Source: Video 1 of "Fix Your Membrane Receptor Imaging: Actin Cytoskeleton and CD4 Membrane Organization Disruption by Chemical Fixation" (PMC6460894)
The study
The authors image cultured COS7 cells (monkey kidney line) alive and then during or after chemical fixation, using several kinds of light microscopy, to examine how fixation protocols affect the cell and its membrane proteins.

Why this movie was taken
It is one of a set following vesicles or lamellipodia while fixative is added, either pre-warmed or ice-cold. This file is identified from its name and the supplementary caption as the vesicle region with warm fixative. A live COS7 cell is filmed by phase contrast with white LED light, in medium at 37 °C and 5% CO2; there is no fluorescent marker, and grey levels reflect optical contrast only. The medium is replaced at t = 0 min with 4% paraformaldehyde (PFA) pre-warmed to 37 °C, in PEM buffer. Single panel, cropped region, 80 frames about 15 s apart; the printed clock runs from -4.75 to 15.00 min. Image sequences were drift corrected. Scale bar 5 µm.

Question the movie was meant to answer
How does vesicle movement compare before and after warm fixative is added, and what is the time course of any change?

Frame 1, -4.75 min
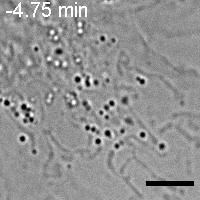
This is a stretch of cytoplasm in a living COS7 cell, flat enough for individual organelles to be seen without a label. Phase contrast reports optical density, so identities are tentative. The compact dark granules, roughly half a micrometre across, are probably lysosomes, late endosomes or lipid droplets. The bright bodies, concentrated in what is probably thicker cytoplasm, may be fluid-filled endosomes, or dense granules lying at another focal height. The long, thin, curving threads are most likely mitochondria.

In living cells generally, kinesin and dynein use ATP to haul such vesicles along microtubules in runs, broken by pauses and by jostling in the actively stirred cytoplasm. Formaldehyde enters quickly and reacts mainly with protein amines, progressively crosslinking motors, tracks and the surrounding protein network. Vesicle motion therefore reports how fast warm PFA actually arrests the cell's interior.

Nearly five minutes before the fixative, the cell looks healthy: its mitochondria are extended rather than swollen or fragmented, and its granules are discrete, some clustered and others scattered singly among the threads. One frame cannot show transport, so the coming minutes must supply the baseline of live movement.

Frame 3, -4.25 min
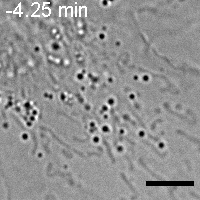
The living cytoplasm is in constant motion, but over these 30 s most granules make only short net moves, under about 1 µm, as if jostled or moved in brief opposing pulls. Neighbours move independently: a touching pair of granules stays together for the first 15 s, then separates to about 1 µm between centres, while the solitary granule below the large cluster barely shifts. Members of that cluster swap places yet stay grouped. This suits local motor activity and cytoplasmic stirring better than bulk flow. Fast microtubule runs could be missed at 15 s sampling.

The mitochondria, if that is what the threads are, also bend and reposition; one long thread curls at its tip, then is no longer traceable as the same arc.

Near the cluster, a bright pair gives way to a dark pair, and a neighbouring bright group partly darkens. This favours some bright bodies being dense granules out of focus, although replacement by other vesicles is possible.

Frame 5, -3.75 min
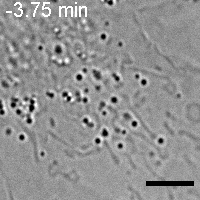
The live cytoplasm now shows slow directed movement alongside the jostling. One granule in the peripheral group moves the same way in both 15 s steps, covering about 1.3 µm, as expected if one motor type is briefly winning. A touching pair near the centre barely moves at first, then shifts together by about 0.7 µm, while the granule just below it hardly moves. Such a stop-and-go shift, not shared by that neighbour, argues against bulk flow; the two may be tethered or sharing a track.

Another dark granule disappears from its place in the last 15 s. It may have left focus or run to the newly formed pair about 3 µm away, which would need only about 0.2 µm/s, but its identity cannot be followed.

The large cluster loosens around a brighter centre without dispersing. The presumed mitochondria keep bending; one beaded thread becomes traceable again as a loop, so its apparent break was probably a focus change rather than fission.

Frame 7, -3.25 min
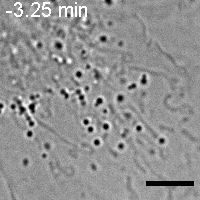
The living cytoplasm now shows clear directed transport. A touching pair of granules in the peripheral group moves about 1 µm in each 15 s step, outward toward another pair that stays nearly in place while turning and closing up. A net 2 µm in 30 s averages 0.07 µm/s, well below typical motor speeds, so this probably reflects short runs broken by pauses. The solitary granule below the large cluster, nearly still earlier, shifts about 0.9 µm and then stops, as if a motor briefly engaged. The outermost dark granule barely moves, again arguing against bulk flow.

The large cluster loses its ring-like form, and some members line up in a chain leading toward a long thread. They may share a microtubule path with a mitochondrion, though no tracks are visible.

Blurred bodies appear in the thin cytoplasm below within the last 15 s; they could have arrived by transport or changed focus. The presumed mitochondria also remodel: a rounded loop near the periphery becomes an open hook.

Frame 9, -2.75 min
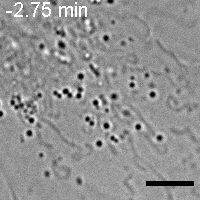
The live cell's granules keep sorting themselves independently, and contacts between them prove temporary. In the first 15 s both touching pairs in the peripheral group come apart into four single granules. The largest moves about 1.4 µm, then almost stops, while the others shift less and in different directions, as expected if each carries its own motors. This shows that the earlier closing-up was contact, not fusion.

The chain leading from the large cluster was also short-lived. In the last 15 s part of the dense clump opens into smaller, paler granules, probably members spreading apart or tilting out of focus, since fission of so many at once is unlikely. Beside it, an additional pair makes a row of granules that may follow a shared track. The solitary granule below the cluster stays paused.

The presumed mitochondria remain flexible: the peripheral hook nearly closes into a loop, then reopens. Active baseline transport is intact.

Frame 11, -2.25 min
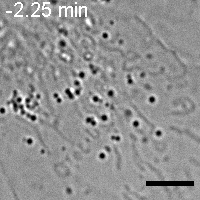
The live cell's transport is still stop-and-go, and individual granules switch between pausing and moving. The solitary granule below the large cluster shifts only slightly at first, then moves about 0.8 µm, ending its pause as if a motor had re-engaged. The lower granule of the peripheral group travels outward in both steps, about 1.3 µm in total. Its neighbour drifts about 0.9 µm the opposite way, so bulk flow still fits poorly. A blurred granule in the thin cytoplasm may have run about 3 µm outward, roughly 0.1 µm/s, if it is the same body each time.

One touching pair turns in place without separating, probably tethered or sharing local attachments. The upright pair in the row beside the cluster instead comes apart.

The cluster's pale members become dark again within 15 s, supporting a focus change over fission. Nearby, a dark rod resolves into two granules, so it was probably a short chain. The presumed mitochondria keep bending, including the peripheral hook.

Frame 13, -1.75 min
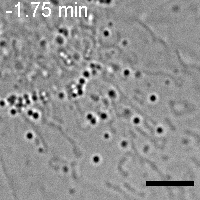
The living cytoplasm keeps rearranging its granules within seconds. In the first 15 s, the pale members on the inner edge of the large cluster give way to a dark clump. By the end, much of the cluster has spread into a band, with a touching pair and a single granule set apart beside it. So fast a reversal suggests loose, shifting contacts and focus changes rather than fusion and fission.

The clearest run is a reversal. The blurred body in the thin cytoplasm, which had been travelling outward, now probably comes back inward by about 1.2 and then 1.1 µm, if it is the same body. A switch within 15 s at nearly unchanged speed fits opposed kinesin and dynein pulls on one cargo.

The touching pair in the peripheral group comes apart, its likely members ending about 2 µm from each other, while another pair nearer the centre stays together and turns slightly. This again fits separate motor loads and local tethers. The lower peripheral granule pauses, then moves about 0.7 µm.

The presumed mitochondria also stay pliable: a nearly straight rod bends into an L and then a hook. The long outer thread now shows a gap of roughly 1 µm, either fission or a segment leaving focus; later frames may decide.

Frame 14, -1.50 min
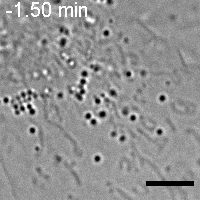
The living cytoplasm keeps its granules mobile, with some converging while others part. The large cluster contracts from a band into a compact patch. Its dense clump resolves into separate granules, while the pair that stood apart moves back about 0.6 µm to rejoin it. The solitary granule below shifts about 0.6 µm the same way, possibly under a shared inward pull such as dynein's. The blurred body in the thin cytoplasm makes the longest step, continuing inward by about 1.3 µm, though one step cannot exclude local stirring for the others.

Elsewhere, directions differ. The outermost of the dark peripheral granules runs about 1 µm outward, its inner neighbour moves about 0.5 µm inward, and another barely shifts. Two paler granules close from about 2 to 1 µm apart, while the central touching pair opens slightly. A pale body beside the row gives way to a sharp dark granule, probably by coming into focus.

The presumed mitochondria still flex: the peripheral hook becomes a tighter arch. The outer thread's gap persists, so fission remains possible but unproven.

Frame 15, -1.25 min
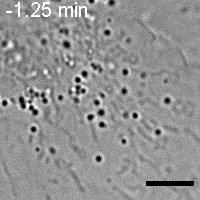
The live cell's granules keep moving in brief, uncoordinated steps, so baseline transport still looks intact just over a minute before fixative. The apparent shared inward pull does not persist: the solitary granule below the large cluster nearly stops, while the compact cluster opens again. Some members pack into an elongated clump, and a sharp pair appears toward the central row, where paler bodies lay before; it may have come into focus or moved about 1 µm.

In the thinner cytoplasm, one granule moves about 1.2 µm outward, whereas a blurred one shifts about 1 µm inward, if each is the same body. Opposed steps suit separate kinesin- or dynein-driven pulls. The central touching pair comes apart mainly because its lower granule moves about 0.9 µm, so any tether was temporary.

The presumed mitochondria keep flexing, and the peripheral arch loosens. More of the outer thread fades, favouring focus loss over fission without excluding it.

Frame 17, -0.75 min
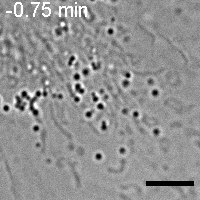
The living cytoplasm keeps transporting single granules with under a minute to fixative. One outer granule moves inward in both 15 s steps, about 1.5 µm in total, while a paler granule comes outward about 1 µm to within roughly 1.3 µm of it. Opposing movements so close together suit separate dynein- and kinesin-driven pulls and argue again against bulk flow. Two inner granules likewise close from about 2 µm apart to near contact, whereas several neighbours barely shift. Another granule pauses for one step, then moves about 0.9 µm outward.

The large cluster first spreads into separate granules, then draws into linked chains, probably through loose contacts or shared tracks.

A bright pair darkens stepwise into a dark rod, strengthening the idea that many bright bodies are out-of-focus granules. The outer thread is traceable as a nearly continuous line again, with a short side arm, so its gap was more likely focus loss than fission, though rejoining remains possible.

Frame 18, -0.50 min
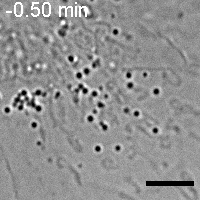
The cell is still actively shuffling its organelles half a minute before fixative, so the live baseline holds. The two granules in the thin cytoplasm below both shift inward, by about 0.8 and 0.5 µm, while an upper granule moves about 0.5 µm outward and several peripheral ones barely move. Such mixed behaviour suits separate motor pulls and pauses. A paler peripheral granule may have moved about 1 µm while sharpening, if it is the same body.

The large cluster's linked chains give way to a compact network within 15 s, so they were loose contacts. The neighbouring row pair draws together into a short rod, and an upper rod now looks like a single granule, probably because its members overlap along the viewing direction; fusion cannot be shown.

The presumed mitochondria keep flexing: a sagging thread straightens, while the lower hook gives way to a faint ring. The outer thread's side arm fades, leaving its connection uncertain.

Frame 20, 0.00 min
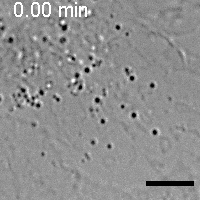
The cell enters the warm PFA exchange with its transport still running; nothing yet shows arrest. In the last live step, the two granules in the thin cytoplasm below move about 0.6 and 0.8 µm, then barely shift as the medium is replaced. Elsewhere in that second step, a small granule below the large cluster moves about 1.1 µm, if it is the same body, and several central ones move about 0.5 µm. So the lower pair's stillness is more likely an ordinary pause than early crosslinking, although PFA may already be reaching the cell.

At the exchange, most presumed mitochondria fade together, the large cluster resolves into finer granules, and dark granules emerge where bright bodies lay in thicker cytoplasm. So sudden and widespread a change suggests a shift in focus or phase contrast from swapping fluid, rather than mitochondrial loss or vesicle shrinkage. Slight movement of the cell itself is possible. Arrest must therefore be judged from positions in the coming frames.

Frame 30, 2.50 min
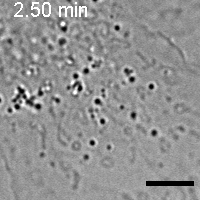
Granule transport stops almost as soon as warm PFA arrives. By 0.25 min, one frame after the exchange, the isolated granules already sit where they were at 0 min, apart from a shift of about 0.1 µm that they share, which fits residual drift. From then through 2.50 min they hold their places to within about 0.1 µm, although several had still moved 0.2-0.5 µm in the 15 s ending at 0 min. Pairs neither join nor part, and the large cluster holds its arrangement. Formaldehyde has probably crosslinked motors, tracks and surrounding cytoplasm enough to block both hauling and jostling; loss of ATP supply could contribute. This does not show that membrane proteins are immobile: in endothelial cells fixed with 1% PFA alone, most of one surface receptor stayed mobile (PMC5051640).

The threads reappear by 0.50 min and sharpen further while largely keeping their shapes, supporting a focus or contrast shift rather than mitochondrial loss. As they sharpen, the solitary granule below the large cluster fades in place between about 0.75 and 2 min, as do a few others near the centre, so focus is probably still settling.

Faint rings, about 1 µm across, also become clear by about 1 min. At least two were already visible before 0 min at nearly the same spots and size, so the fixative did not create them. Others emerge from blurred spots and could be coming into focus or rounding up.

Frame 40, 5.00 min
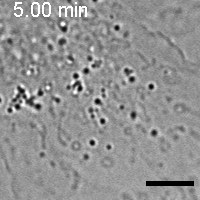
The fixed cell stays locked: over these 2.5 min no granule run, separation or new contact is visible, and the isolated granules, the large cluster and the presumed mitochondria all hold their places. The arrest seen by 0.25 min was therefore not a long pause. PFA probably continues to add crosslinks to an already immobile protein network, but phase contrast cannot show that chemistry or how complete it is.

Late in the interval, between 4.50 and 5.00 min, several bright bodies in the thicker cytoplasm and beside the large cluster dim, while dark granules become clearer at or next to the same spots. With transport stopped, a small focus shift explains this better than vesicle exchange, strengthening the view that many bright bodies are granules at another height.

The faint rings keep about the same size and position, so progressive swelling is not evident. An early shape change remains possible only for those rings that were not already visible before the fixative.

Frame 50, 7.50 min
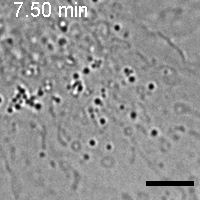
The fixed cytoplasm stays arrested through 7.50 min, with no traceable granule run, separation or new contact. The isolated granules and the presumed mitochondria keep their places and shapes, even though live granules often moved 0.5-1 µm in a single 15 s step. There is thus no sign that transport or free jostling resumes after the early stop, as expected if formaldehyde has tied granules, motors and tracks into one protein network. Loss of ATP alone would stop hauling but should leave some thermal wobble, so the stillness of even small granules favours crosslinking, although wobble finer than this resolution would be missed.

One exception stands out. A small dark body in the thin peripheral cytoplasm, still since soon after the exchange, vanishes between 5.50 and 5.75 min while its neighbours keep their contrast. So local and sudden a loss fits slow focus drift poorly; a loosely held body, perhaps on the cell surface, may have come away, but its fate is not visible.

In the outer arm of the large cluster, a granule darkens in place so that the arm looks more like a row, while the solitary granule below begins to reappear. Slight focus drift explains these better than granules parting.

The faint rings neither grow nor move, so any shape change behind them is not continuing.

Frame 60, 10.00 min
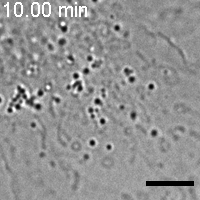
The fixed cell remains arrested at 10.00 min: its isolated granules, the pairs and the large cluster all keep their positions, with no run, separation or new contact. The early stop has now lasted more than nine minutes without reversing, as expected of a stably crosslinked protein network, though phase contrast cannot show whether crosslinking is still advancing.

The organelles change only in contrast, and in two ways. The solitary granule below the large cluster darkens gradually in place, reappearing at the spot where it faded in the first two minutes. That recovery without displacement fits an organelle drifting back into focus rather than loss and regain of material; slight settling of the fixed cell could contribute.

In the last 15 s the change is instead sudden and widespread: granules in the cluster and the central group darken, while some isolated peripheral granules soften. Opposite changes in one step, with no movement, fit a small jump in focus. The faint rings still neither grow nor move, and the long outer thread keeps its course.

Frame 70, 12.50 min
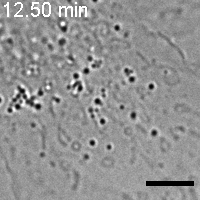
The fixed cell stays locked through 12.50 min. Isolated granules, touching pairs and the long outer thread hold their places, with no run, separation or new contact. Twelve minutes without recovery fits a stable crosslinked network, while live granules rearranged within 15 s.

The sudden contrast change at 10.00 min reverses by 10.25 min: the granules that had darkened pale again and those that had softened sharpen. So brief and complete a reversal confirms a passing focus jump, with no biological change behind it. After that the organelles barely change even in contrast. The solitary granule below the large cluster stays dark in its place, so its recovery from the early fade persists.

The cluster's arms, the small central groups and the faint rings look as they did just before the jump, which gives no sign of granules parting, late swelling or blebbing.

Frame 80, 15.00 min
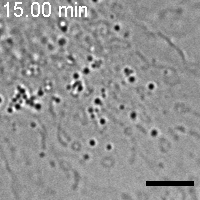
The fixed cytoplasm does not visibly move in these last 2.5 minutes: the isolated granules, the large cluster, the central group and the long outer thread all keep their places and spacing. The whole time course is therefore a single early switch, from stop-and-go transport up to the exchange to arrest by 0.25 min, with no visible slowing tail or recovery through 15 min. Warm PFA probably crosslinked the motors and surrounding protein network within about 15 s, although loss of ATP supply may have helped at the start. Stillness at this scale does not show that crosslinking is complete, or that individual membrane proteins are held.

One bright body in the thicker cytoplasm dims in a single step between 12.75 and 13.00 min and stays dimmer, while its neighbours are unchanged. It may have shifted slightly in height, which would mean that a few bodies are held less firmly than the rest; its nature is unknown.

The faint rings and ovals keep their size and clarity, which argues against late swelling or blebbing.

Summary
The COS7 cell keeps its organelles stirred, probably through kinesin and dynein pulling on microtubules plus jostling of the cytoplasm. From -4.75 to 0 min, dense granules (probably lysosomes, late endosomes or lipid droplets) move in a stop-and-go way, often 0.5-1 µm in 15 s. Neighbours move in different directions, touching pairs join and part, and the large cluster reshapes between rings, chains and compact patches. One blurred body apparently runs outward and then returns, at over 1 µm per step. The presumed mitochondria bend, curl and straighten throughout.

When warm PFA replaces the medium at 0 min, focus or phase contrast shifts abruptly. By 0.25 min the traceable granules have stopped. Formaldehyde has probably crosslinked motors, tracks and surrounding protein, with ATP loss a possible contributor. From then to 15.00 min, granules, cluster and threads hold their arrangement. Some organelles darken or pale in place, sometimes reversibly, which fits focus wander and one brief focus jump at 10.00 min better than biological change. Many bright bodies are probably granules at another height: in the companion ice-cold movie the same granules turn bright and then dark again as focus jumps.

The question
Vesicles move continually before warm fixative and show no visible net movement afterwards. Arrest is seen by 0.25 min, with no slowing phase resolved and no recovery through 15.00 min; the isolated granules then keep their places to about 0.1 µm. Two exceptions are single bodies: one vanishes between 5.50 and 5.75 min and one dims abruptly by 13.00 min. The frames at -4.75, -2.75 and -0.75 min show different arrangements, whereas those at 5.00 and 15.00 min nearly superimpose. The movie answers the before-and-after comparison clearly for this cell.

The time course is answered only partly: 15 s sampling and the disturbance at exchange hide the exact onset, and very small movements would be missed. In the companion ice-cold movie the granules also hold their arrangement from 0.25 min, so at this sampling the two cells show no obvious difference in arrest time. A fixative-free buffer exchange is lacking. Other work on cells that included COS7 found organelles still moving during PFA fixation, with blebs and vacuoles forming (PMC5753035), so the speed seen here need not hold for every protocol. Nor does the movie test membrane proteins: after 1% PFA alone, over 70% of a surface receptor stayed mobile in endothelial cells (PMC5051640).

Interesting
1. Small granules lose visible jostling together with directed runs. This could mean the cytoplasm sets like a gel, beyond motor failure. Confidence is moderate, because at 15 s sampling motor-driven and thermal movement are hard to separate. Fast particle tracking of live, ATP-depleted and PFA-treated cells would test it.

2. Granules repeatedly touch and separate, while the large cluster reshapes without dispersing. They may share microtubules, tethers or brief organelle contacts. Temporary contact is fairly sure; its mechanism and any exchange of content are unknown. Lysosome, lipid droplet and microtubule labels, followed by nocodazole, would help.

3. Presumed mitochondria curl into hooks and loops before PFA, and faint rings and ovals persist after it. At least two rings were present before the exchange, one where a hook had been at -0.75 min, and they stay at nearly the same spots and size through 15.00 min. That these rings predate PFA is fairly sure; that they are looped mitochondria locked in place is a low-confidence guess, since vacuoles or focus could explain them, and other rings first become clear after fixation. Mitochondrial matrix and outer-membrane labels in focus stacks, with buffer-only and reduced-light controls, could decide.

